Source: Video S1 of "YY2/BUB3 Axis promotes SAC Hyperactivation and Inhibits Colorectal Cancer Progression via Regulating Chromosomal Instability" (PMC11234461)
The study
The authors change the level of YY2 in HCT116 cells, a near-diploid human colorectal cancer line, and test what this does to the spindle assembly checkpoint, mitotic timing and chromosome stability.

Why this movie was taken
It is the control for the YY2-overexpression movie. According to the figure legend, control cells were transfected with the empty vector pcCon (pcEF9-Puro); no mitotic drug is mentioned for this movie. The methods say nuclei were stained with Hoechst 33342, a DNA dye, 30 min before imaging; the signal is displayed in green, presumably a display colour. Single panel, widefield fluorescence on an inverted microscope at 37 °C, one image every 5 min. The printed clock runs from 00:00 to 01:35, which fits hours:minutes; the video shows one image per 200 ms. No scale bar is visible in the supplied frames.

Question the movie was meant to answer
How does the stained DNA of a control cell change over time, and how long does the cell take from nuclear envelope breakdown to anaphase onset?

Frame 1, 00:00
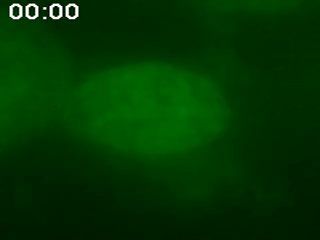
The HCT116 cell at the centre is still in interphase, most likely G2, or at the very start of prophase. Its Hoechst-stained DNA fills a smooth oval nucleus almost evenly, which means the chromatin is largely decondensed and confined, presumably by an intact envelope, though the envelope itself carries no label. A few dim patches inside are probably nucleoli, which hold little DNA and normally disassemble as cells approach mitosis; faint brighter flecks could be heterochromatin or the first condensation, and the widefield blur does not separate these. Hoechst reports DNA content, not cycle stage, so G2 is a guess based on this cell having been chosen for a mitosis movie.

In human cells generally, Cdk1–cyclin B drives chromosome condensation and envelope breakdown, and spindle microtubules then capture kinetochores. Unattached kinetochores generate the checkpoint complex containing Mad2 and BubR1, which restrains APC/C-Cdc20. Once all are attached, APC/C destroys securin and cyclin B, separase cleaves cohesin, and the sister chromatids part.

The interval from envelope breakdown to anaphase therefore reads out attachment and checkpoint timing together. This empty-vector cell, with its endogenous YY2 level, sets the baseline for overexpression. Neighbouring nuclei are out of focus and say little about their own stage.

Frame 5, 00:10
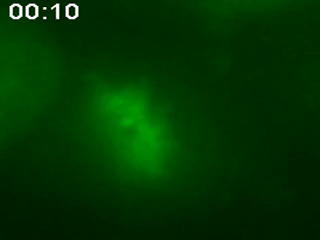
The cell enters mitosis within the first 5 min and is already gathering its chromosomes toward a spindle equator. By 00:05 the smooth oval nucleus is gone and the DNA is condensed, ragged and clumped, so the envelope has very probably broken down, though only the lost boundary shows this. Two dense masses flank a dimmer centre. They are not separating sisters, because by 00:10 the DNA forms one compact, tilted band; chromosomes ringing a young spindle would fit better.

The band is an early, uneven plate, probably late prometaphase. Microtubule attachments and motors such as CENP-E generally drive this congression. The tilt suggests that the spindle turned or that the plate is being seen from a new angle. A faint projection at one end may be a chromosome not yet aligned, which would keep the checkpoint active.

Such rapid condensation makes late G2 or prophase likelier than ordinary G2 at 00:00. The mitotic clock therefore starts between 00:00 and 00:05.

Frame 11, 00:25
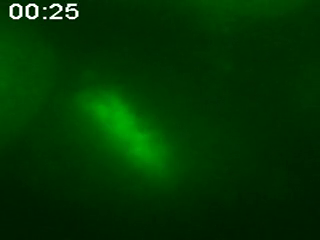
The cell turns its loose band of chromosomes into a near-metaphase plate, and its sisters have not parted. Congression proceeds without a visible setback: the band is about as wide at 00:15 as at 00:10, though slightly dimmer, then by 00:20 it narrows with a spur and a side arm, and by 00:25 it forms a straighter, denser bar about a third narrower than the first band. As it tightens, the band also turns by roughly 20° up to 00:20 and then part of the way back, so the young spindle is probably still settling its axis. The 00:10 band was therefore an early prometaphase arrangement rather than a settled plate.

Kinetochores probably gained paired attachments to opposite poles, with Aurora B helping to release faulty ones, while chromokinesins pushed arms toward the equator. The brighter Hoechst signal fits tighter packing, though an edge-on view or better focus would add to it.

A very faint patch beyond one end of the plate could be an unaligned chromosome or blur. Alignment does not show that the checkpoint is satisfied; the cell has now spent 20–25 min in mitosis since probable envelope breakdown, without anaphase.

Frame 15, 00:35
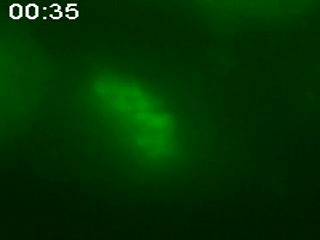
The cell still holds its sisters in one mass, but the plate probably tilts after its tightest alignment so far. At 00:30 the chromosomes form a narrow, dense bar, bent at one end, as expected for metaphase. By 00:35 the DNA is broader and dimmer, with a shallow cleft dividing it into two offset parts. The neighbouring nuclei keep their brightness, so general bleaching does not explain the dimming; a plate turned partly toward the viewer, or shifted in focus, would spread the signal without losing DNA.

In other human cells, cortical dynein, anchored by LGN and NuMA, pulls on astral microtubules and rocks the metaphase spindle; that may be happening here. The cleft cuts across the plate rather than along it, so it does not look like ordinary sister separation, although very early anaphase seen obliquely remains possible. The faint patch beyond the plate's end is no longer distinct, but that cannot show full attachment. With no clear anaphase, mitosis has lasted 30–35 min.

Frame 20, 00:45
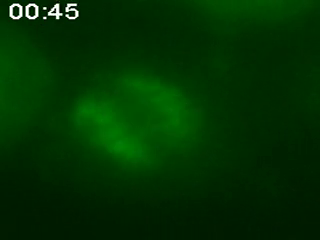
The cell enters anaphase between 00:40 and 00:45, pulling its sister chromatids into two roughly parallel sets on either side of the former plate. At 00:40 the chromosomes still form one continuous mass and the cleft seen at 00:35 has closed, so that cleft was probably a passing tilt or distortion of the plate, not early anaphase.

The abrupt split fits checkpoint release: APC/C-Cdc20 would have destroyed securin, freeing separase to cut cohesin nearly simultaneously on all chromosomes. Shortening kinetochore fibres and spindle elongation probably both drive the sets apart, but DNA staining cannot apportion the movement. One set is dimmer, more likely from defocus than from unequal DNA content. No distinct lagging chromosome or bridge stands out between them, though blur could hide a thin one.

With envelope breakdown probably between 00:00 and 00:05, breakdown to anaphase took about 35–45 min, this control cell's baseline.

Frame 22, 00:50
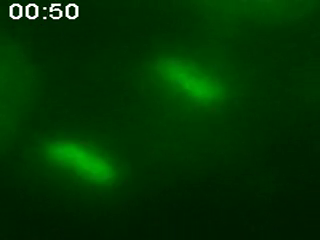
The cell carries its two chromosome sets far apart, reaching late anaphase or the start of telophase. Their separation has grown about 2.6-fold in 5 min, and both moved outward by similar amounts, as expected if the two half-spindles pull evenly. In other human cells, kinetochore-fibre shortening finishes within minutes, so spindle elongation probably supplied much of this movement: there, antiparallel midzone microtubules are slid apart mainly by EG5 and KIF4A, and cortical dynein is thought to contribute late in anaphase (PMC8098747). Unlabelled microtubules leave that split a guess.

The left neighbour's nucleus retreats during the same 5 min while the midpoint of the two sets hardly moves, so this is not field drift; the elongating cell may be pushing it aside, but contact is not visible.

Each set is now a short, dense bar of similar size and brightness, which supports defocus rather than unequal DNA as the cause of the dim set at 00:45. Gathering into a shorter, edge-on bar would also brighten it. Whether chromatin itself packs tighter is unsettled: live imaging of rat kidney cells put peak compaction in late anaphase, but electron microscopy of human RPE1 cells found chromosomes already expanding then (both in PMC11346515). No bridge or lagging chromosome shows in the cleared gap, suggesting grossly even segregation, though a thin DNA thread could escape detection.

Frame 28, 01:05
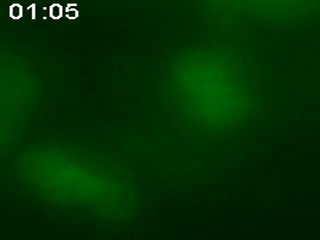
The cell passes through telophase, turning its two compact chromosome sets into young daughter nuclei. Each dense bar loses intensity by 00:55, then broadens until by 01:05 the DNA forms a wide, soft-edged mass; in one daughter a smaller, dimmer lobe extends from one end. Steady neighbouring nuclei argue against bleaching; decondensation fits best, although some of the early dimming could be defocus as the daughters shift in depth.

In human cells, falling Cdk1 activity lets PP1 and PP2A strip mitotic phosphates. BAF helps gather the chromosomes so that membrane encloses them as one mass, and restored nuclear import swells the nucleus. Envelope re-formation is probably under way here, but is unlabelled.

The fast anaphase movement is over by 00:50, since the spacing grows only about 5% by 01:00. Both daughters then step outward again by 01:05, to nearly a quarter beyond their 00:50 spacing. This second, slower move probably belongs to cytokinesis, as the daughter cells push or crawl apart, although neither furrow nor cell border is visible. The sets' tilts, no longer parallel at 00:55, suggest that the daughters turn somewhat independently, perhaps as a cleavage furrow loosens their coupling. No bridge or separate DNA fragment is evident between them, though faint ones would be lost in this blur.

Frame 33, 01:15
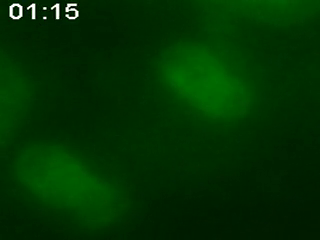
The two daughters are rebuilding interphase-like nuclei, with each chromosome mass becoming smoother and fuller. One daughter's DNA is still irregular and lobed at 01:10 but oval by 01:15. Its sister widens from a narrow, uneven bar but keeps the smaller, dimmer lobe at one end, so its outline is not a plain oval. This is 30–35 min after anaphase began, late telophase or very early G1. Nuclear import through newly assembled pores probably swells the nuclei as chromatin loosens and lamins reassemble, though DNA staining shows only the shape.

The first daughter also looks slightly brighter and sharper. It should not be replicating DNA this early, so better focus is likelier, perhaps because the daughters are flattening back onto the dish. A faint dim patch inside it could be a re-forming nucleolus, or just uneven chromatin.

The nuclei reach their widest spacing at 01:10, about a third more than at 00:50, and by 01:15 have begun to come back slightly, so the outward phase is ending. They now lie nearly parallel, mainly because the first daughter's nucleus changes orientation; part of that could be its change from an irregular to an oval shape. No micronucleus or bridge is evident, which supports grossly even segregation, but blur could hide a small one.

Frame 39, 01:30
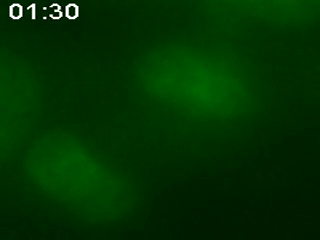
The daughters settle into early G1, 45–50 min after anaphase onset, and their nuclei drift back toward each other by roughly a tenth of their spacing, mostly between 01:20 and 01:25. In other human cells, nuclei often move inward as daughters respread after cytokinesis, with microtubules and actin repositioning them; that may be happening here, though neither the cell borders nor the cytoskeleton is visible. The left neighbour shifts too, so drift or crowding may contribute, but the daughters move in opposing directions along the line between them, which uniform drift cannot explain.

One daughter's nucleus lengthens by about a tenth and turns by roughly 20°, leaving the two long axes perhaps 10–15° apart, while its sister changes little in size and keeps its two-lobed outline. Continued nuclear import and chromatin loosening could explain the enlargement, as could flattening or defocus. Hoechst brightness rises at 01:25 and falls by 01:30 in both daughters and in the left neighbour alike, so this last dimming is probably focus or illumination rather than a step in decondensation. A brighter patch in the enlarging nucleus could be denser chromatin or a fold. No micronucleus or bridge is evident.

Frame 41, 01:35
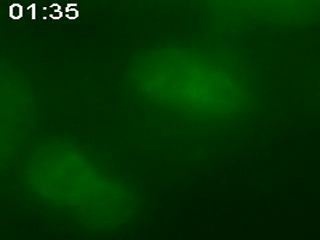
The daughters remain in early G1, 50–55 min after anaphase onset, and change little. Their spacing barely alters, so the inward drift of 01:20–01:25 has stalled.

The daughter nearer the left neighbour again shows a waist between a larger lobe and a smaller, dimmer one. The waist is not new: the dim lobe has been recognisable since 01:05, while this nucleus was still forming. That persistence favours an envelope that re-formed around an uneven chromosome mass over a momentary change of focus, although lasting indentation by the cytoskeleton, or a nucleus that stays tilted, could look similar. The lobes are continuous, so this is not evidence of a micronucleus or missegregation.

Its sister keeps the brighter patch seen at 01:30, which favours denser chromatin or a fold over passing blur. Dimmer areas beside it could be re-forming nucleoli, where rRNA transcription normally resumes after mitosis, but they carry no nucleolar marker.

This control cell thus completes a grossly even DNA segregation, with a breakdown-to-anaphase time of about 35–45 min. One cell cannot show the population's spread, and Hoechst does not show whether abscission is complete.

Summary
An HCT116 cell divides its replicated genome by packing it into chromosomes, aligning these on a spindle and, in human cells generally, holding sister cohesion until the checkpoint stops restraining APC/C-Cdc20. Hoechst shows only the DNA; spindle, envelope and checkpoint proteins are inferred.

At 00:00 the DNA fills a smooth nucleus, probably in late G2 or prophase. By 00:05 it is condensed and ragged, so the envelope has probably broken down. Chromosomes gather into a loose band by 00:10, which turns and narrows into a near-metaphase plate at 00:25 and a tight one at 00:30. The plate distorts or tilts at 00:35 but remains one mass at 00:40. Sisters have parted by 00:45 and lie about 2.6 times farther apart by 00:50, probably through kinetochore-fibre shortening and spindle elongation. From 00:55 the DNA dims and broadens as it decondenses. The spacing hardly changes until 01:00, widens to a maximum at 01:10, then shrinks by about 15% by 01:25. One daughter nucleus is oval by 01:15 and the other keeps two lobes; by 01:35 both are probably in early G1, without an evident bridge or micronucleus.

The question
The DNA of this control cell goes from diffuse to condensed, aligned, split and decondensed again within 95 min. Breakdown probably falls between 00:00 and 00:05, and anaphase onset between 00:40 and 00:45, so the interval is about 35–45 min. The movie answers the DNA question clearly and the timing question partly: 00:00, 00:05, 00:40 and 00:45 bracket the interval, but breakdown is inferred from lost nuclear shape, and 5-min sampling limits precision. The cleft at 00:35 leaves slight doubt about the anaphase call, though its closure at 00:40 argues against earlier separation. The wild-type cell of Supplementary Video S3 is similar: its DNA is already condensed at 00:05 and its sisters part between 00:45 and 00:50. Two cells give no population spread, and only comparison with YY2-overexpressing cells can reveal a YY2 effect.

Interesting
1. The plate widens and appears to tilt at 00:35, after tight alignment. Cortical dynein may rock the spindle while the checkpoint is being satisfied. Confidence is low to moderate, because a focus shift could look similar. Confocal stacks with labelled tubulin and centrosomes, with and without LGN depletion, would test it.

2. The left neighbour's nucleus recedes from the dividing cell, with its largest step between 00:45 and 00:50, just as the chromosome sets fly apart around a nearly fixed midpoint. It moves partly back by 01:25, when the daughters' nuclei move inward, and withdraws again by 01:35. Mitotic elongation may push neighbours aside. The displacement is clear; its cause is a guess, since independent migration fits too. Membrane labels, tracking of many neighbours and mild myosin II inhibition would help.

3. One daughter's nucleus has a waist and a dim end lobe from 01:05 to 01:35, whereas its sister's becomes smooth. Uneven envelope re-formation or cytoskeletal indentation could cause this. Confidence is low to moderate: the shape persists, but a tilted nucleus could look the same. Lamin and actin imaging in three dimensions through G1 would separate these.

